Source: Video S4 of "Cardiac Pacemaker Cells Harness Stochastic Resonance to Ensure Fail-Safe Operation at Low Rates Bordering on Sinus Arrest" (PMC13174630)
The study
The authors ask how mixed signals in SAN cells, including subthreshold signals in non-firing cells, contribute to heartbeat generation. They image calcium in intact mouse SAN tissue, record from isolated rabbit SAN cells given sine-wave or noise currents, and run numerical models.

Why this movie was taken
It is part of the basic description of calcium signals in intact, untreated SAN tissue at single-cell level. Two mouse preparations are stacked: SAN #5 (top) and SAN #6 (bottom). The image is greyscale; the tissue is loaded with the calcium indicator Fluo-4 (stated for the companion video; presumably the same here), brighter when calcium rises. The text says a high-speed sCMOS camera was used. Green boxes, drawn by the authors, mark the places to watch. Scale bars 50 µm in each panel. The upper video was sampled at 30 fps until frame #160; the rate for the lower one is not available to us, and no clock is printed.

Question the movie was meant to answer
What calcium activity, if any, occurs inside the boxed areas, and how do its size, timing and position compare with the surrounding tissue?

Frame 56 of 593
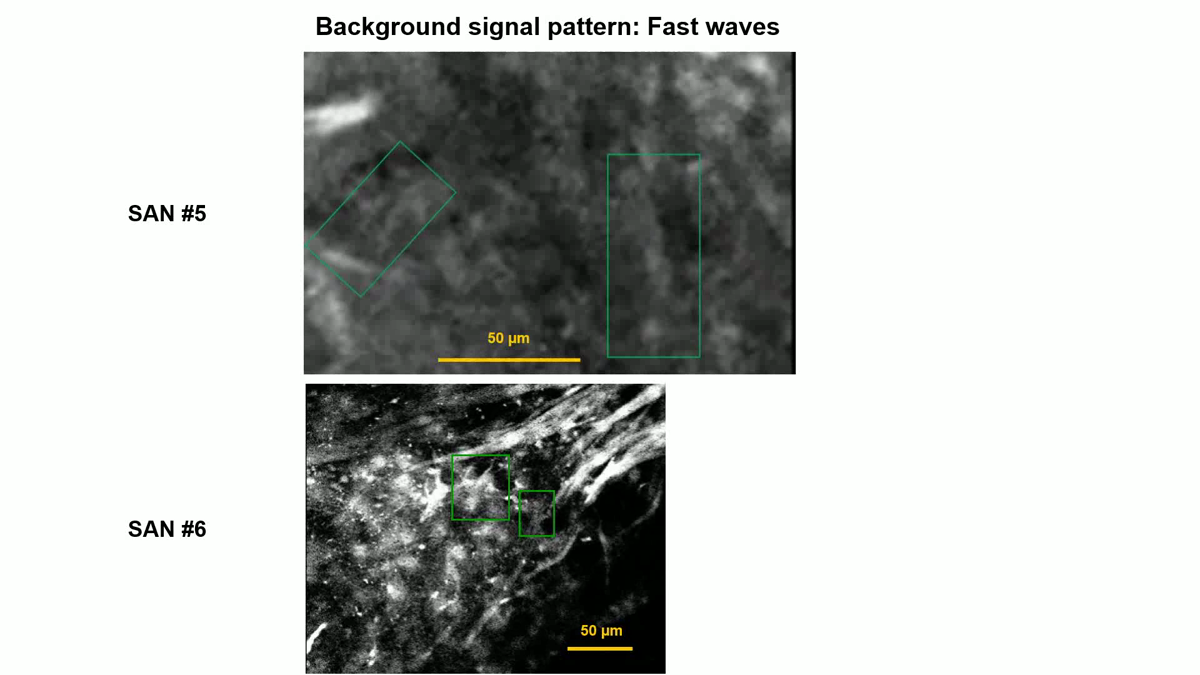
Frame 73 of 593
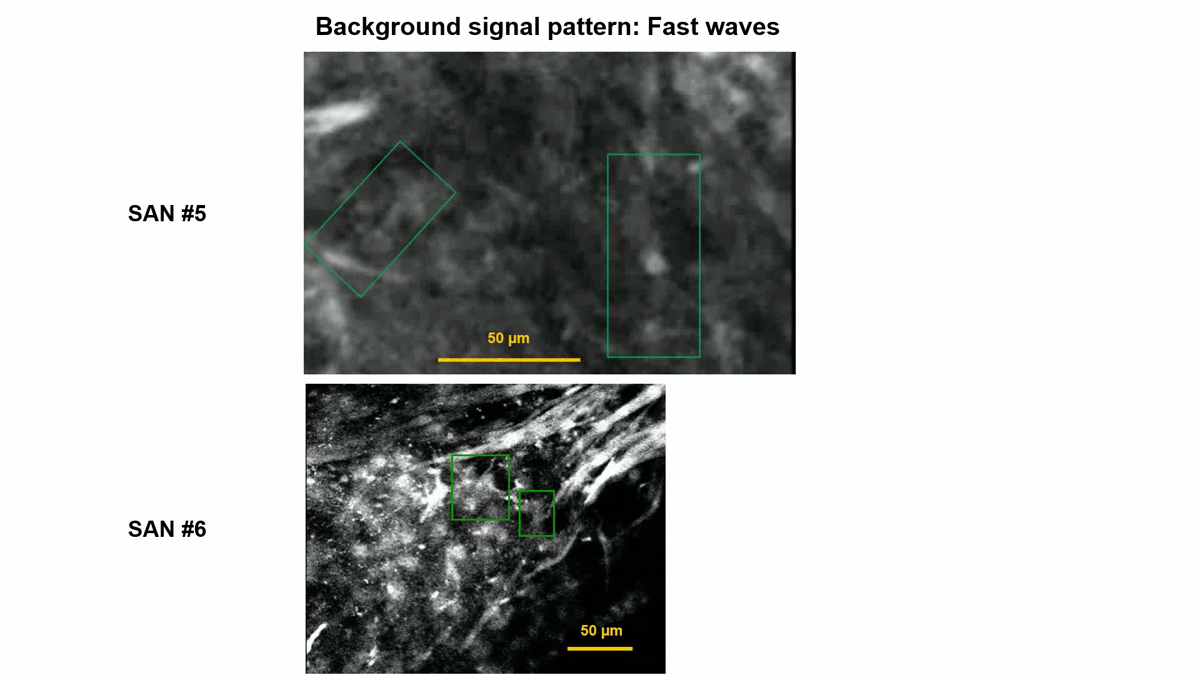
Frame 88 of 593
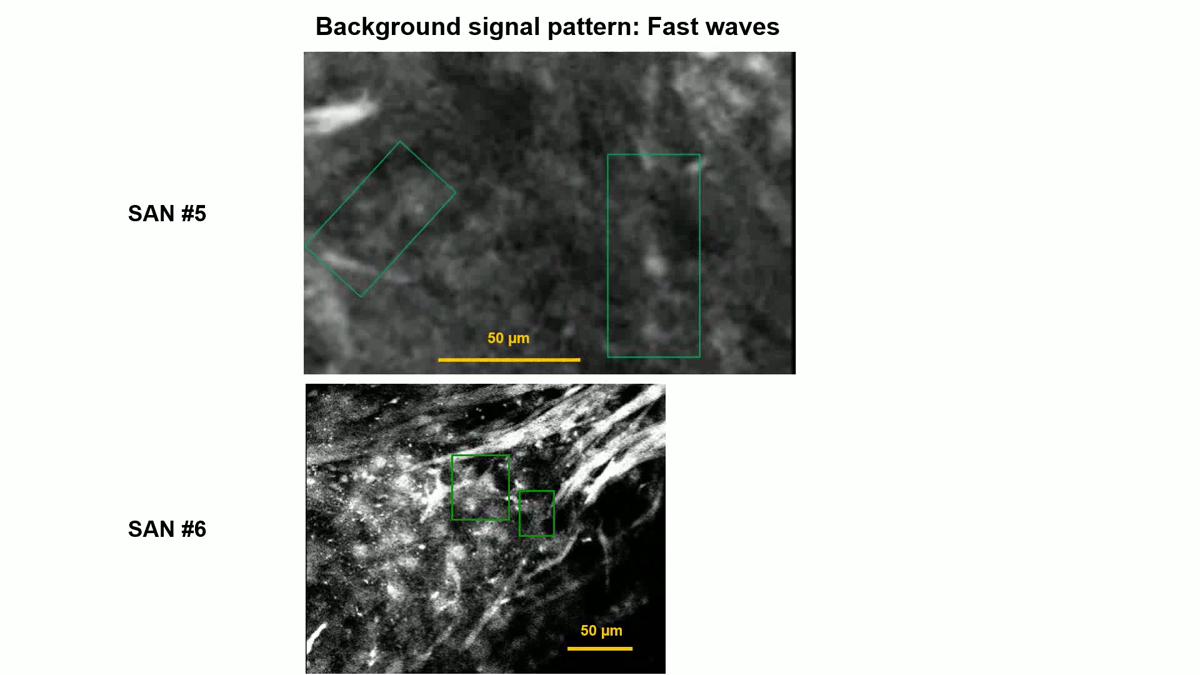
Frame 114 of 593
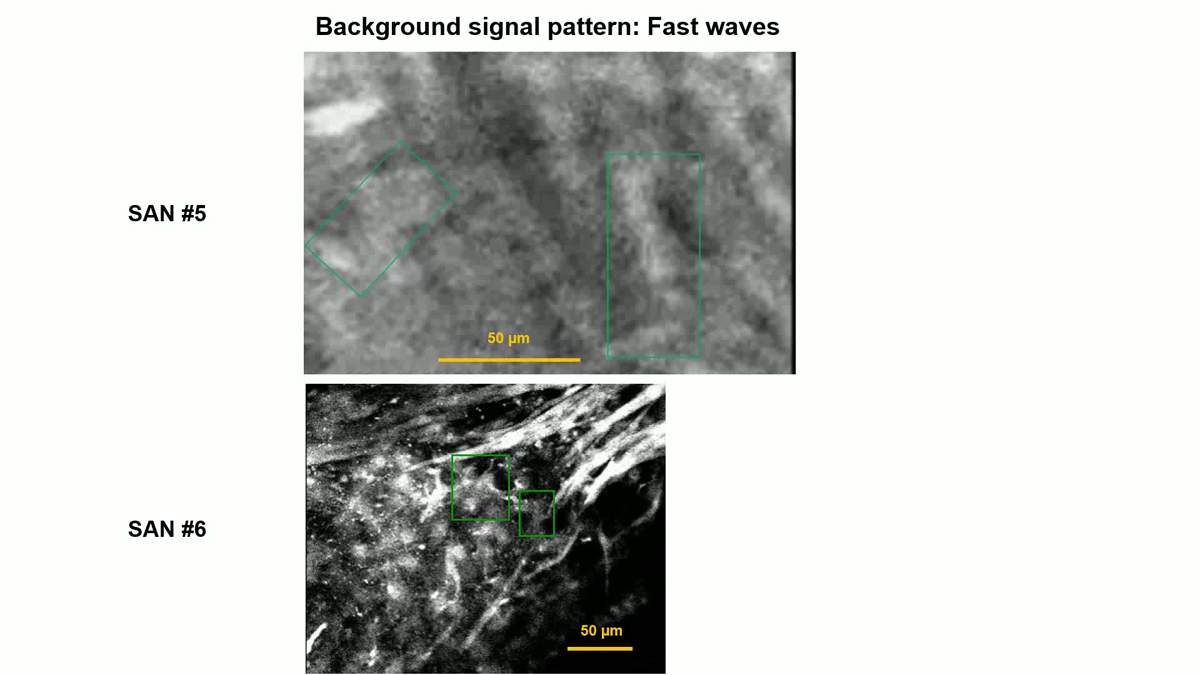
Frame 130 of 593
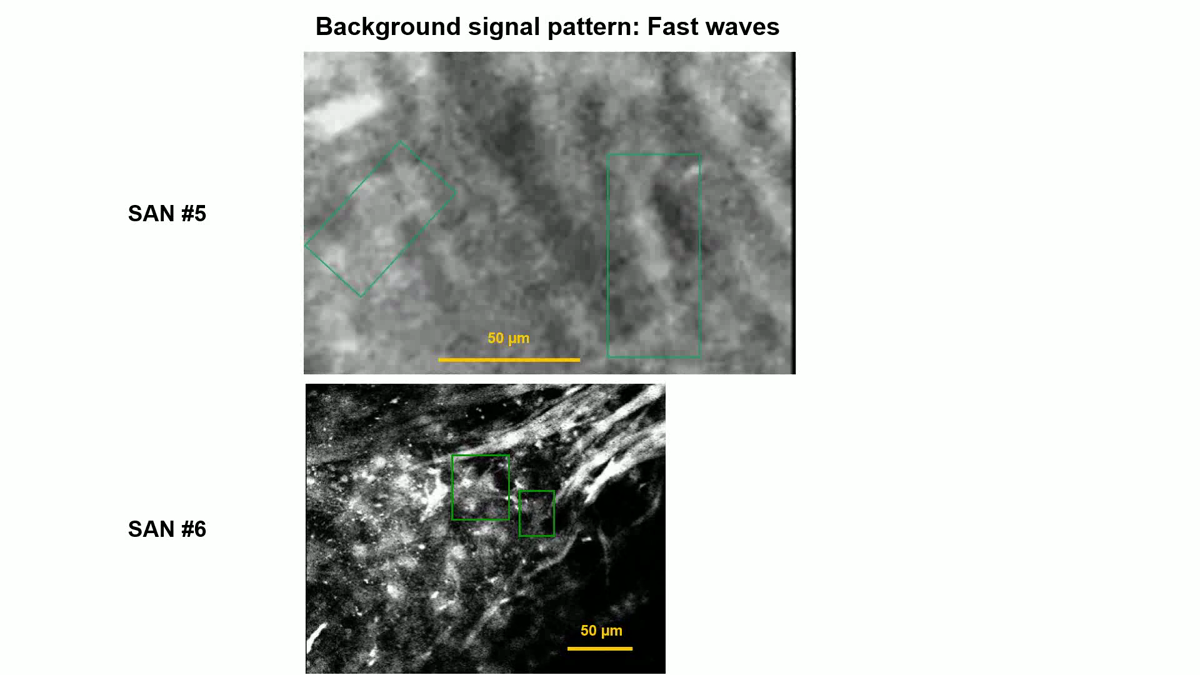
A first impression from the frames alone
Late-responding cell slips one beat: 14 calcium peaks for 15 shared beats, with lag growing first. From my notes, shared beats start near 41, 63, 88, 111, 133, 156, 178, 201, 221, 245, 269, 291, 314, 336 and 359. The smaller-box cell peaks near 49, 73, 97, 119, 145, 167, 190, 211, 234, 255, 280, 303, 335 and 363. Its lag is about 8-9 frames early on and about 10-13 later. The peak near 335 comes about 21 frames after the beat at 314, or as the beat at 336 begins, and the next peak is early. One response is therefore missing over the span. This resembles Wenckebach-like conduction or a slightly slower calcium oscillator losing phase, and differs from simple one-to-one triggering with a delay. The slip is the cycle after the neighbouring branched cell made its unusual extra partial release (294-300), so the two deviations may be linked, though one case cannot show this. It revises my earlier reading of one event per beat.

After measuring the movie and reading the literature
Pacemaker cell's calcium wave lags, misses one beat
In living mouse pacemaker tissue, one cell makes its own calcium wave a few frames after nearly every shared beat, but the delay grows until, once clearly, the wave misses a beat and then starts again in step; whether the beat nudges or triggers the wave was not tested.

One thing first: this film cannot say why the cell loses step. Voltage and pacing are missing, and there is one clear slip in one cell.

That slip is real. After registration, SAN #6 shows 25 shared beats every 22.7 frames, while the small-box cell gives 23 calcium events every 24.2. In the reader's span there are 14 events for 15 beats. The delay starts at 2 frames, stays near 5-7, reaches 10, and then beat 315 gets almost no response in any part of the cell (about 3 grey levels, against 10-21 for ordinary mid-cell events). The next event comes 19 frames after that beat, just ahead of beat 338, and the following one is in step with beat 361. Motion is small throughout.

A late event at 578, outside the reader's span, looked like a second slip. It is ambiguous. At beat 564 the upper end of the cell does rise normally and a wave then travels down, and the onset delays before it had been shrinking, not growing. The film ends there.

The events are mostly waves inside the cell: in 14 of 23 both ends light after the middle. A slightly slower local oscillator, nudged by each beat, would explain this. Phase clustering supports coupling (0.70, p between <0.0001 and 0.006). But three measurements weaken it: surrogates built from non-slip intervals give p=0.08, a phase-response fit gives p=0.10, and the interval's dependence on beat arrival is not clearly different from zero. A slope well below 1 argues against plain fixed-delay triggering, but Wenckebach-like recovery failure remains open: the missed beat came only 12 frames after a wave.

The signal is not spill-over from the branched neighbour, which fires about once per two beats. That cell's extra release at beat 293 is unusually large, but one coincidence shows no link.

None of 3 comparable panels (SAN #1, #2, #5) shows a similar cell, in a scan that recovers this one but can miss weak cells.

The paper labels the box as local calcium release without timing analysis; Figure 1 shows other preparations, and Figure S1 was not viewed. Fenske 2020, the nearest opened paper, shows bidirectional waves in non-firing SAN cells and calls them unrelated to neighbours' beats; Bychkov 2020 could not be opened. What is left as new is a single example of such waves keeping near step, then slipping. It is a new case of a known kind, of modest interest.

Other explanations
(1) Beat-triggered wave or conduction with Wenckebach-like recovery (about 25%): for, beats 315 and 564 came only 12 and 14 frames after a wave, the longest rests give the shortest lags, and at 564 the upper end responds at the beat; against, slope below 1, and beat 497, 13 frames after a wave, was answered (third smallest prominence measured is not needed: it is the smallest, 9.7). Lag falling with rest is partly arithmetic for any steady oscillator. (2) Free-running oscillator (about 13%): for, slope not different from 0, a linear clock of period 24.3 predicts 1-2 slips, p=0.08 and p=0.10 above; against, phase clustering and 4.1-frame residuals. (3) Light from the branched cell: rejected, it peaks every 44.9 frames, close to one per two beats (12 peaks). (4) Motion: small through the slip at 315; the late event at 578 follows a motion episode. (5) Slip caused by the branched cell's extra release: that release at 293 is real and the largest off-beat bump (32 against -8 to 19), but it is 1 case and the late event at the end had an ordinary bump (15.7). Not supported. (6) Interstitial or glial cell instead of a myocyte: not excluded.

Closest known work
Nearest opened: PMC7641277 (Fenske 2020). Same: intact mouse SAN, non-firing cells with calcium waves from the cell centre spreading both ways; rare in wild type, common in HCN4FEA. It also describes phasic entrainment of slower cells through gap junctions. Left as new: one cell in tissue described as untreated whose waves have a preferred phase to the beat, near 1:1, with growing lag and one slip; Fenske calls such waves temporally unrelated to neighbours' transients. PMC13174630 (source, opened): capture of isolated cells by imposed currents. PMC9665107 (Bychkov 2020): could not be opened, so a like description there is not excluded. PMC3695077, PMC5612473, PMC12905712, PMC13134431: search openings only (LCR period in isolated firing cells; ECG-level sinoatrial Wenckebach; review of entrained oscillators).

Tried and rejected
Whole-box mean hides the slip. Spectrum of the cell peaks at the beat period (22.6), not 24.2. Frequency-ratio map finds the 2:1 branched cell but misses this one; the phase map finds it. Subtraction of strand signal was unstable (coefficients -0.37 and 0.10), so raw ROI amplitudes were also used. Circle-map fit not significant. My earlier wording that only the events after the longest rests rise together is withdrawn: 459 does too. My earlier 'probable second slip' is withdrawn as ambiguous. Not done: targeted SAN #5 box analysis (footage repeats after 522 file frames), and recounting events from the upper and lower cell regions alone.

